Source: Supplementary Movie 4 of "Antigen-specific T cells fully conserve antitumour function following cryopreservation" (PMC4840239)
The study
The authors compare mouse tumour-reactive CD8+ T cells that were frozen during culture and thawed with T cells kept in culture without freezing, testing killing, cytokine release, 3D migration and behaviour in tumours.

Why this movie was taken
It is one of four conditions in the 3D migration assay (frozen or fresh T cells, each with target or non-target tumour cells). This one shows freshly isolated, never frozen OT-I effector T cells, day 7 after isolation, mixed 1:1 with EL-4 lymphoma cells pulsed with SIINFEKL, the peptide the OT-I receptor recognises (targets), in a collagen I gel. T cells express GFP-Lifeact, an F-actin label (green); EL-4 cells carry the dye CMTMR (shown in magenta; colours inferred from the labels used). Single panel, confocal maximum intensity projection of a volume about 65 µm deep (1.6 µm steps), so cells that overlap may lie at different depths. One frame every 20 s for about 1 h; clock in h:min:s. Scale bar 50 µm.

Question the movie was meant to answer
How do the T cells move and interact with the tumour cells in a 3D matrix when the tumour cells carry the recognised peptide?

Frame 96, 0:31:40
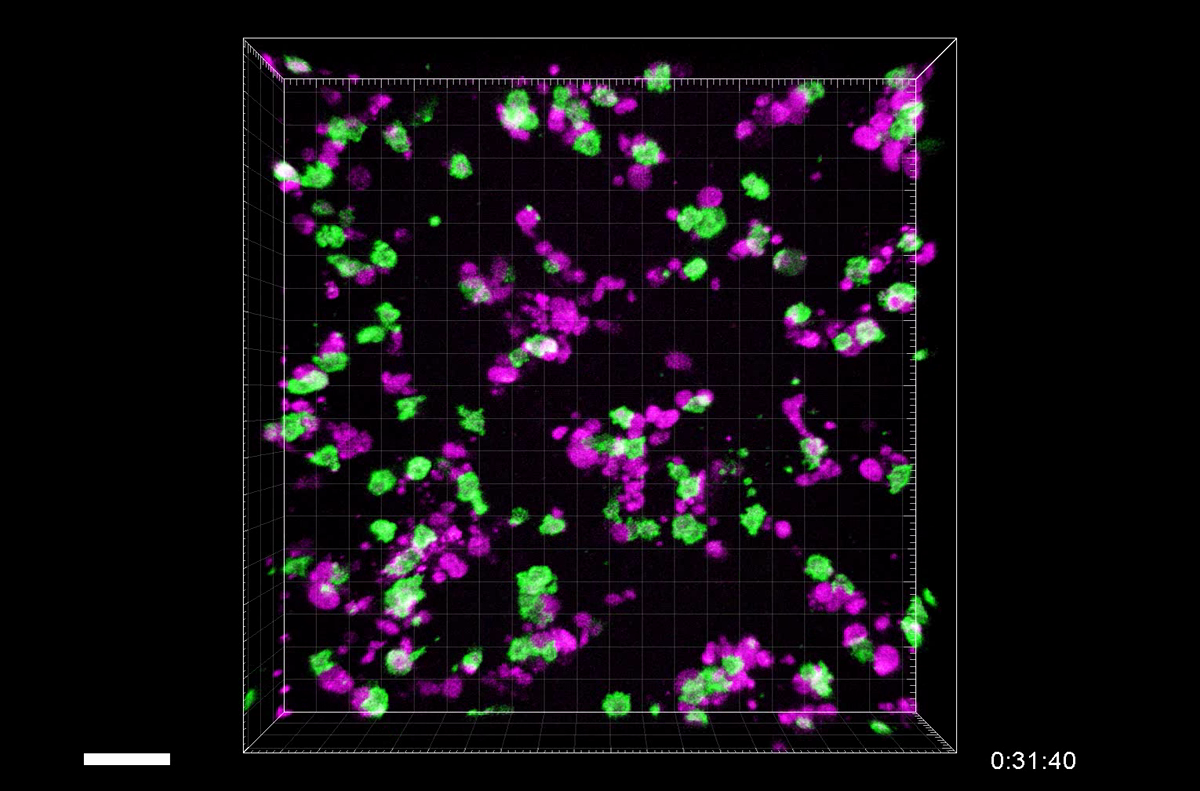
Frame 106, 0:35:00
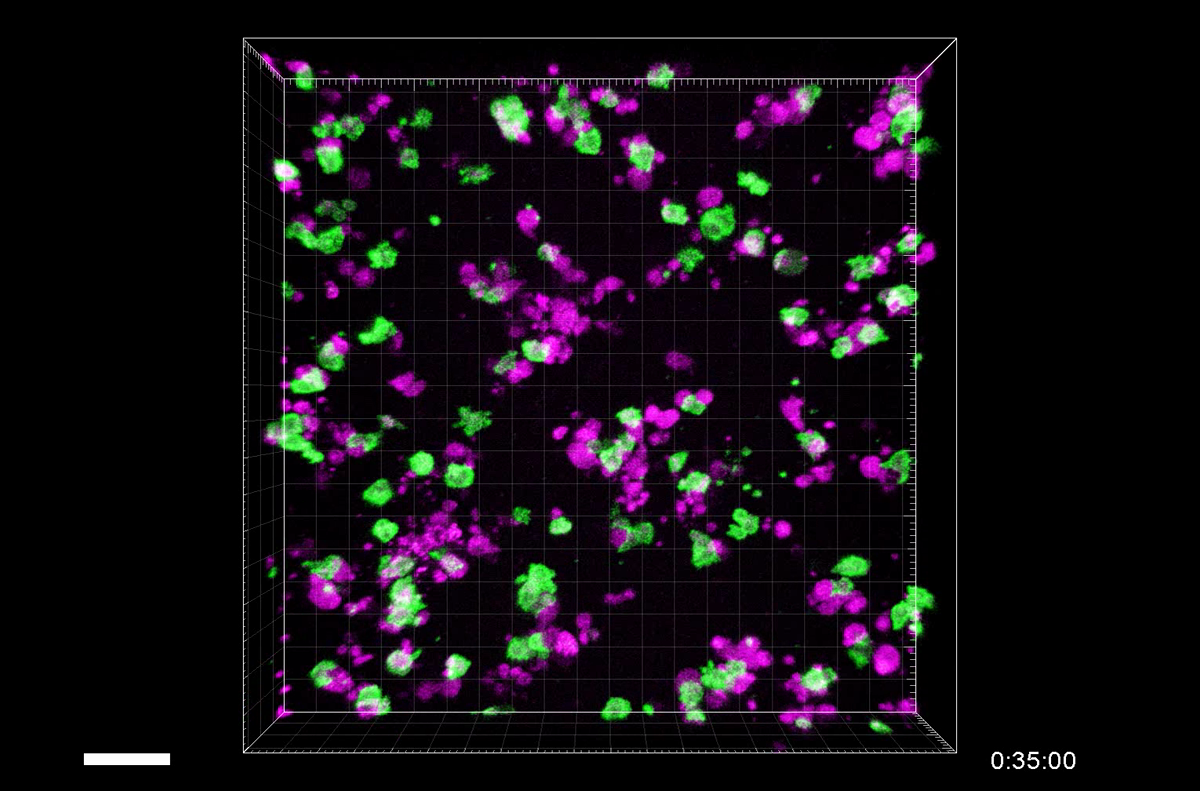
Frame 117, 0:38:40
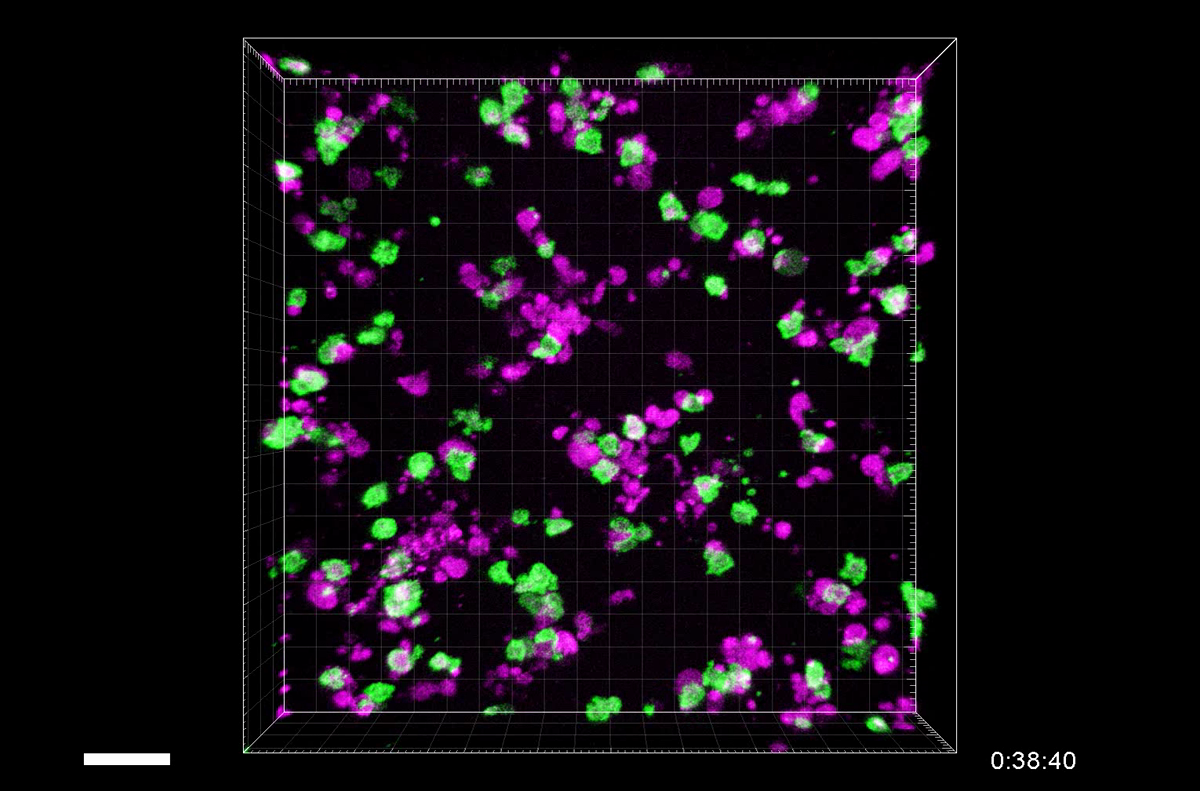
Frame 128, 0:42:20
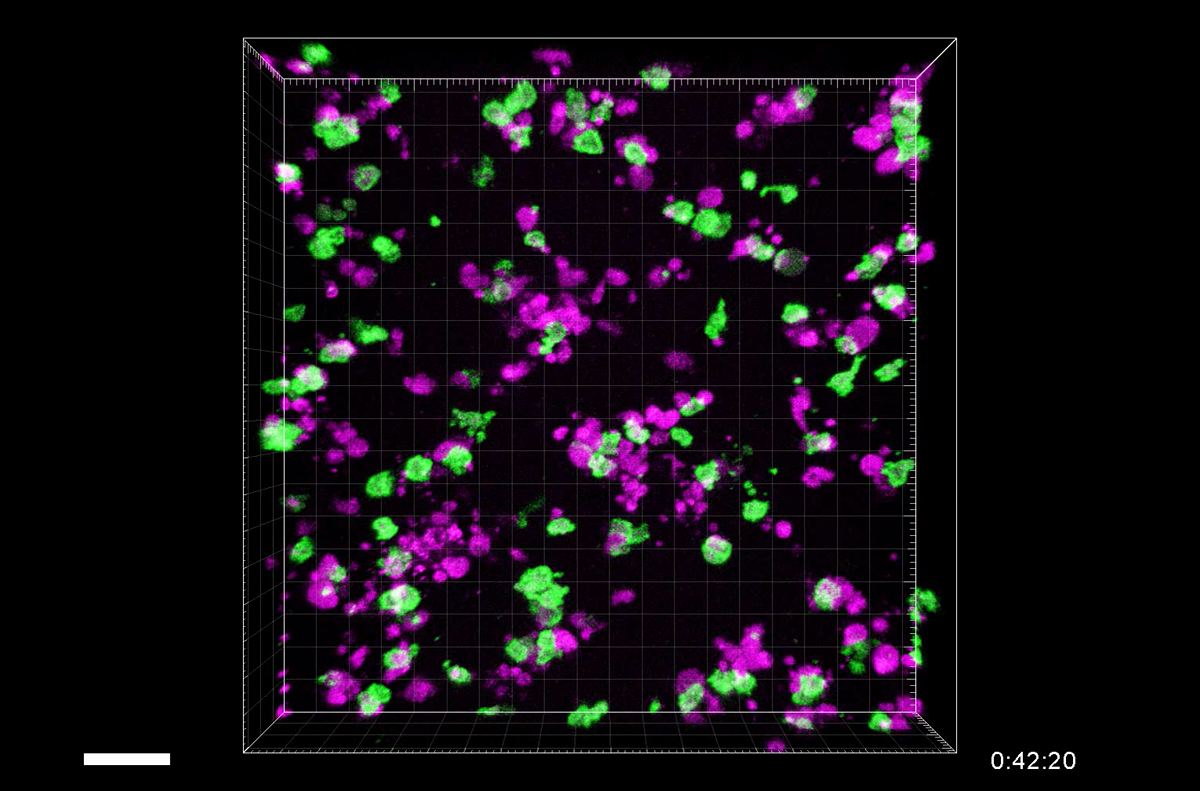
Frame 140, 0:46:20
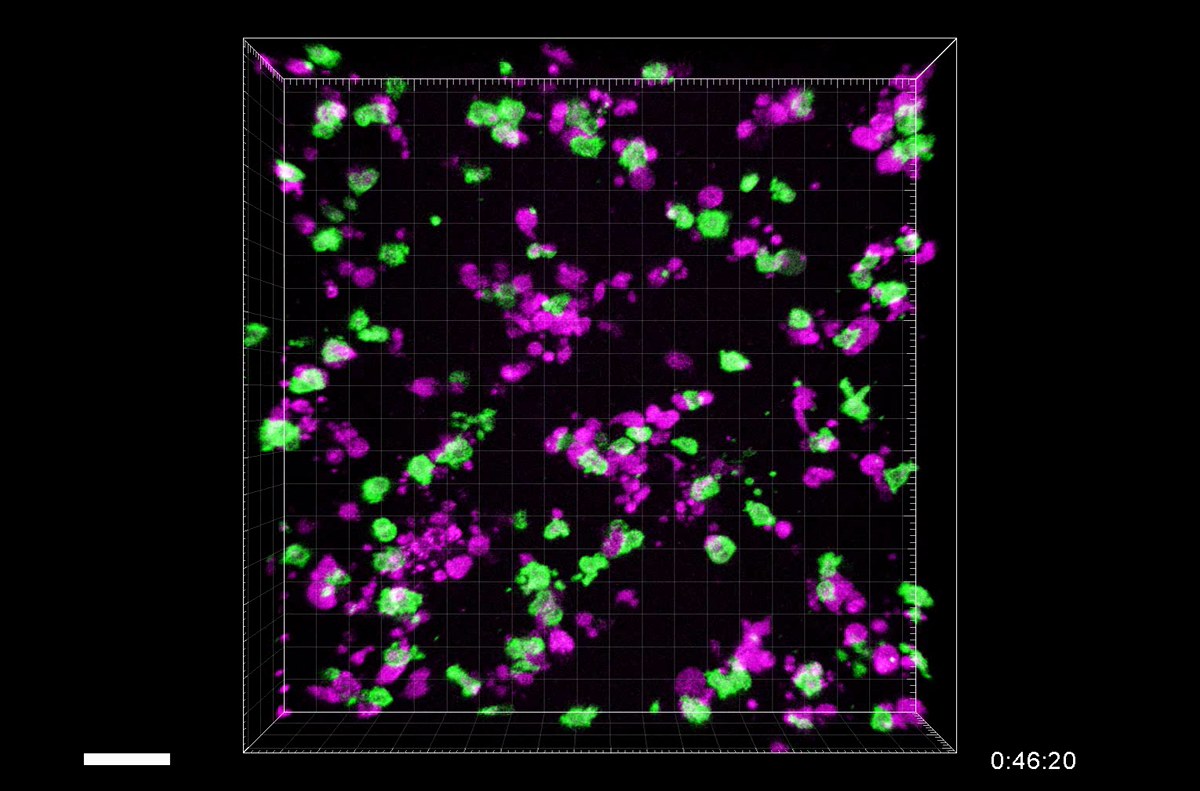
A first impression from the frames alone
Crawling T cells repeatedly carry small target-dye bodies at the leading end. Seen: separate T cells move with a CMTMR body on the leading side, and one reached a body that had lain still before moving off with it (notes 9-12 and 16). Known: amoeboid T cells usually drag adherent material to the rear uropod, and trogocytosed membrane is a known product of T cell-target contact. Inference: a leading position suggests bulldozing, or a small antigen-bearing body held at a forward synapse. In the second case the T cell would carry its own antigen source, which could prolong signalling or expose it to other T cells.

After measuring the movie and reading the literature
Five killer T cells moved tumour pieces ahead
In one movie of a collagen gel with recognisable tumour cells, five killer T cells moved with a dye-labelled piece of tumour cell at the front, and one kept it there through a wide turn; whether recognition of the tumour is the cause is untested.

What cannot be tested comes first: the movies carry no stain for peptide-MHC or cell death, no depth data, and no peptide-free gel with equal debris. Cause is therefore open.

Crawling lymphocytes usually drag adherent material at the rear. In this movie five T cells, of nine bodies I picked by eye and followed, moved with a dye-labelled tumour body ahead of them. The other four were mixed, too slow to judge, or, in one, at the rear by eye.

The best case is one T cell at upper right. A small body lay still in frames 90-112. The T cell met it at frames 113-114 and left with it. It stayed within 60° of the heading in 40 of 40 frames while the heading swung through about 150°, and its position was fixed relative to the heading rather than to the field (resultant 0.97 v 0.66). The cell moved at 6.7 µm/min in this period, against 2.5-3.8 before and 2.9 after. A second cell moved behind a cell-sized body, in front in 25 of 26 frames, with a speck at its own rear.

Several measurements do not support a general rule. Carried dye over all straight segments barely differed from a time-shifted null (42 v 37 of 63). A pair screen gave eight front and two rear but missed all five followed bodies, so I do not rely on it. The frozen target movie, with the same peptide, gave no clear case, though few of its T cells travelled.

In the fresh non-target movie, two methods that do find the main-movie cases gave 0 of 19 and 0 of 18. That is suggestive, but T cells there had less than half as many small bodies nearby (15 v 33 per frame); with equal carrying per nearby body, none of five events would fall there about one time in six. Peptide dependence is not shown.

Drift is negligible and bleed-through was subtracted. I think an adhesive front contact is likeliest, because a loose pushed body should slip off in a turn, but that rests on one cell. Antigen, dead-cell receptors and simple pushing remain about equally possible.

The paper's text passages, Figure 2 and supplementary legends report arrest and slower migration, not this. Motile antigen contacts and trogocytosis are known, from abstracts only. To decide: stain for H-2Kb-SIINFEKL and annexin V, and add equal numbers of pre-killed EL-4 cells with and without peptide.

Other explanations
1. Passive pushing of loose debris along a gel channel: about 30%. For: frontal position needs no adhesion; this movie has the most debris. Against: the turn of cell 197; the other four cells do not exclude it.
2. Antigen-independent adhesion to dead cells (integrins, phosphatidylserine receptors): about 30%. For: bodies look like debris. Against: nothing in these movies; untested.
3. Trogocytosed membrane: about 4%. Against: in cell 197 a whole, pre-existing body was met.
4. Live EL-4 cell leading: about 4%. Possible for the large body of cell 379; EL-4 cells move by themselves in other2.
5. Depth overlap, drift or bleed-through: about 2% for the five cases, larger for weak pairs. Against: shared motion over many frames.

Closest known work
Nearest paper opened: PMC4840239, the source; same movie, arrest on targets reported, carrying not described. No other paper was opened successfully (PMC1088276, an id recalled for Okada 2005 on motile B-T conjugates, was not in the open collection).
Seen as abstract openings only: PMC5775504 (durable contact with TCR stimuli in motile kinapse mode, 2D, fixed stimulus); PMC6743022 (kinapse-like and synapse-like motility on dendritic cells); PMC2276041 (review of T-cell polarity and migration in 3D matrix); PMC8058417 (bead mapping of adhesiveness of motile cells); PMC8151334 and PMC9313125 (trogocytosis, fratricide). Negulescu and Wei on leading-edge antigen sensitivity are recalled leads, not tested.
Left as possibly new: a CTL moving a separate target fragment at its front through 3D collagen and round a turn. The literature check is shallow.

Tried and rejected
Carried dye without bleed-through correction, front 22, side 10, rear 13: rejected. Corrected population measure: 42 v null 37 of 63, no excess. Low-null subset, 9 of 10 front: by eye several are approaches to static clusters. Green-touching movers, T cell behind 28, ahead 5, unclear 12 of 45: includes crowding and brief pushes; other2 gave 11, 8, 62 and other3 2, 5, 12. First pair screen gave no output. Second pair screen: main 8 front, 2 rear; other3 1 front, 2 side, 9 rear, dim dye inside or behind cells or residual bleed-through; other2 0 front, 3 side, 1 rear. It missed all five followed bodies, so neither its front/rear contrast nor its control result is relied on. My earlier use of it as evidence for a peptide effect is withdrawn.

